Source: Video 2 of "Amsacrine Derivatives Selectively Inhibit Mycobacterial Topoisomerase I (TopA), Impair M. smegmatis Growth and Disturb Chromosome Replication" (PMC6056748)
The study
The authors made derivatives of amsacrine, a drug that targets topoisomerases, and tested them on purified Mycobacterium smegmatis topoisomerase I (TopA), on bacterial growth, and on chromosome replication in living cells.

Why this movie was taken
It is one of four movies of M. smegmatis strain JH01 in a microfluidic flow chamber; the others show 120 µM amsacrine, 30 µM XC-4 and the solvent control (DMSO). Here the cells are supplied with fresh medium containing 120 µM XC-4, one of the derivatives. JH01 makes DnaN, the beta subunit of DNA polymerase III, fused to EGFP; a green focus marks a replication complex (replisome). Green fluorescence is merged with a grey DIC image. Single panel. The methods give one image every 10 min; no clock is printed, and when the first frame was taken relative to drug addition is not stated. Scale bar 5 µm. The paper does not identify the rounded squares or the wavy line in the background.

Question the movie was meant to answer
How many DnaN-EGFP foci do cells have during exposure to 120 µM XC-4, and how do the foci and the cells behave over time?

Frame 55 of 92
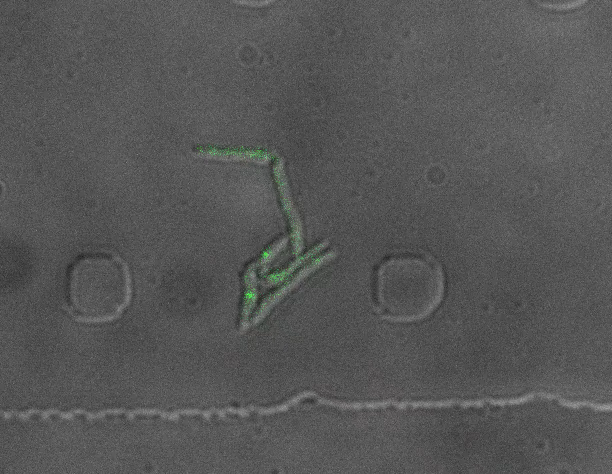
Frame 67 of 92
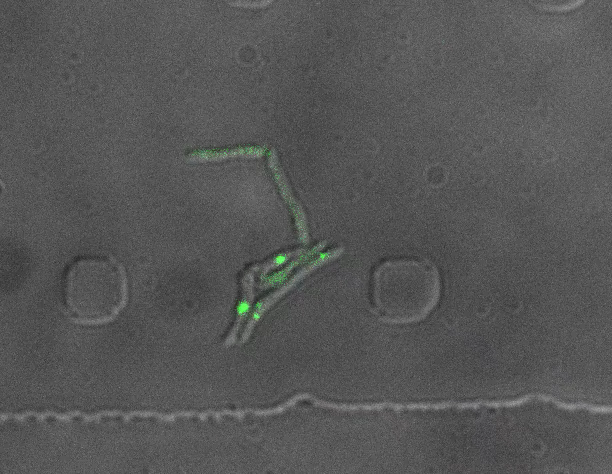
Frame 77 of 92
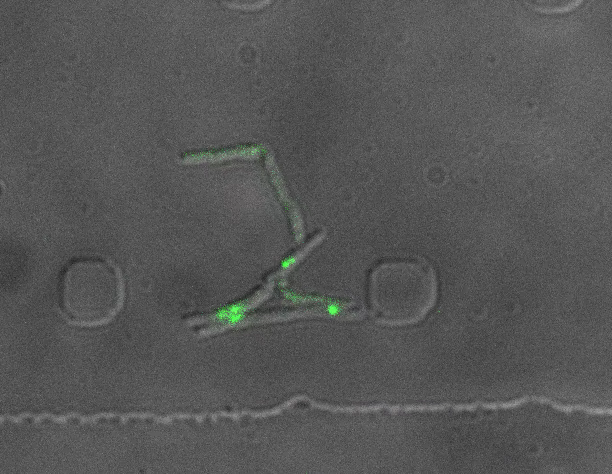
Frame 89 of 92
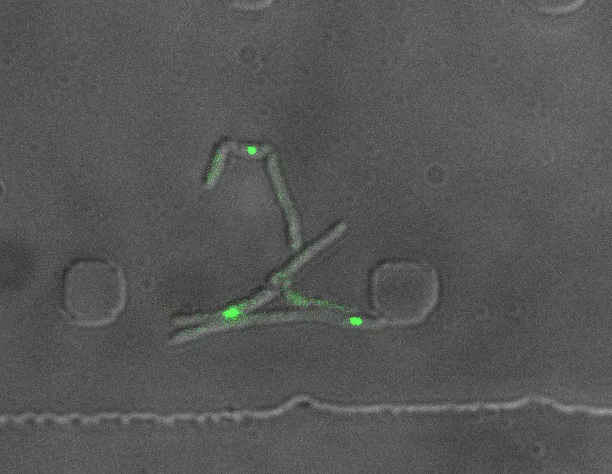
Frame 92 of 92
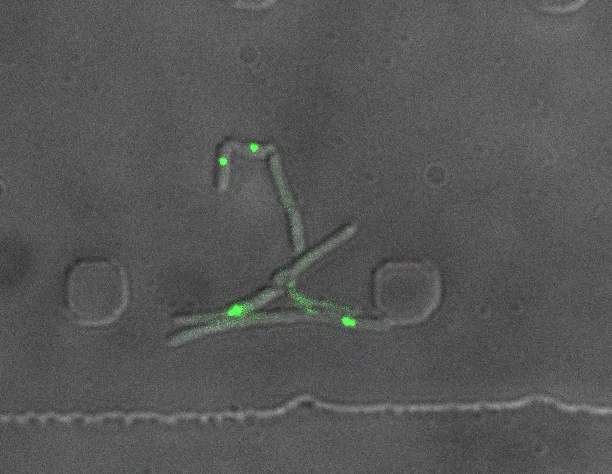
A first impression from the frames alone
After a long hold, replisome assembly and V-snapping resume together, as if one late block held both. Seen: the inner V daughter carries only diffuse DnaN for about 70 min, then gains a focus at frame 53 and is kinked with a focus in each half by frame 55. The outermost upper daughter stays diffuse from about frame 40 to at least frame 86 with little lengthening. By frame 89 it has a focus in the half nearest the older hinge and a sharp mid-cell kink, and by frame 92 each half has a focus. Inference: these cells had probably finished copying and waited with two complete or nearly complete chromosomes, so the hold may act on chromosome separation or septum completion, and initiation may be licensed only when the cytoplasms separate. Unresolved supercoils or tangles after TopA inhibition are one possible cause. Growth arrest followed by general recovery is another.

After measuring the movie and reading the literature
Drug-treated bacterium restarts DNA copying after eight-hour pause
Under a continuous dose of the drug XC-4, one mycobacterium (of three with pauses of many hours) showed no DNA-copying foci for nearly eight hours with little growth, then formed a copying focus, snapped in two and formed a focus in the second half, much the sequence that untreated cells show after short pauses.

Mycobacteria copy their chromosome, close a septum, and later snap apart there. A DnaN focus marks copying; diffuse signal marks its absence. The first reader proposed that, under 120 µM XC-4, one late block holds both copying and snapping.

What cannot be tested comes first: the movie has no origin, nucleoid, septum or viability marker, so no mechanism can be shown.

The pauses are real. The inner lower daughter is diffuse in frames 46-52, has one focus at 53, none at 54, then a kink and a focus in each half at 55. The outermost upper daughter has no focus in frames 40-86, about 470 min, while in most of those frames neighbours show bright foci. It lengthened only about 10%, read by eye; my automatic 25% is withdrawn because the outline was clipped.

The order needs correcting. In the upper cell a focus appears at 87 in a straight cell, the snap follows by 88, and the second half gains its focus at 91. At 87 diffuse DnaN fell near the focus (14.9 to 5.1) but not in the other half (14.8), suggesting closed compartments before the snap. That is one cell and one frame. In the inner lower daughter the same kind of test is ambiguous and does not support closure before initiation. The mid-cell dip in diffuse signal is weak, and reversed in one frame.

Pairing of foci with the snap is ordinary but loose. In the main movie both foci fell within four frames of the snap in 4 of 7 cells; one cell had a focus six frames after, one had foci at least five before, and one formed foci at 66 with no obvious kink by 92. In DMSO, amsacrine and 30 µM XC-4, five followed cells formed foci zero to four frames before the snap, and Fig. 3A draws initiation at division. A joint block is not needed.

The paper gives the average: D+B is 70 min in XC-4 against 33 in DMSO (Fig. S7), which equals the shorter hold. A related study reports longer B+D under novobiocin, and initiation before division is known.

What remains is one restart after about 470 min under continuing drug, among three long-paused cells; the other two never restarted. General growth arrest with recovery explains it at least as well as a specific block. I judge it an extreme single example of a known effect.

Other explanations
1. General growth arrest then recovery: overlaps with the main explanation and is now strengthened, since corrected lengthening is only about 10%; it may be the whole cause. No growth measurement after release was made.
2. A specific late block (chromosome separation or septum closure) gating initiation and snapping: 12%. For: clustering of events in the held cell; one pool test. Against: 3 of 7 cells outside the pattern, weak mid-cell dip, V inner ambiguity, same pairing in DMSO.
3. Septum closed early and only initiation was delayed in two unsnapped sisters: not excluded; closure time cannot be measured without a focus.
4. Focus loss is replication collapse, not termination: 10%. A bright compact cluster preceded loss (frames 31-39); one focus per half later favours completion but is not proof.
5. Snap timing set by flow, crowding or drift: under 10% as sole cause; the exact timing may be mechanical.
6. Bleaching, focus or contrast artefact: under 3% for the whole hold; the one-frame loss at 54 may be defocus.
7. Drug decay or uneven supply: not testable.

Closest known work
Nearest opened: PMC6761567 (relevant passages): M. smegmatis replisome movies; novobiocin lengthens B+D to 86 ± 74 and 101 ± 64 min against 27 ± 10, under continued drug, with slower growth; nalidixic acid stops growth and replisomes, recovering after washout. Same kind of event; differs in drug and target.
PMC6056748 (source, opened): same strain and drug; mean D+B doubled.
PMC5871693 (relevant passages opened): some M. smegmatis cells initiate before division (E period); slow growth lengthens B disproportionately.
PMC13155453 (search abstract only, not opened): delayed recovery of growth-arrested M. smegmatis after relief of a bacteriostatic inhibitor.
Left as new: one example of restart after about 470 min under continuing XC-4. No paper on a joint hold of snapping and initiation under TopA inhibition appeared in six title/abstract searches, which is not proof of absence.

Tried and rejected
Checked duplicated/spliced frames and brightness (none). Focus detection checked on neighbours. Automatic lengths rejected: both were clipped, first at x=185, then at the hinge side x=268; replaced by a by-eye reading from a check. Pool test in V inner at 53: ambiguous and not supportive. DIC averages did not resolve a septum. XC-4 specificity of the focus/snap pairing: rejected.

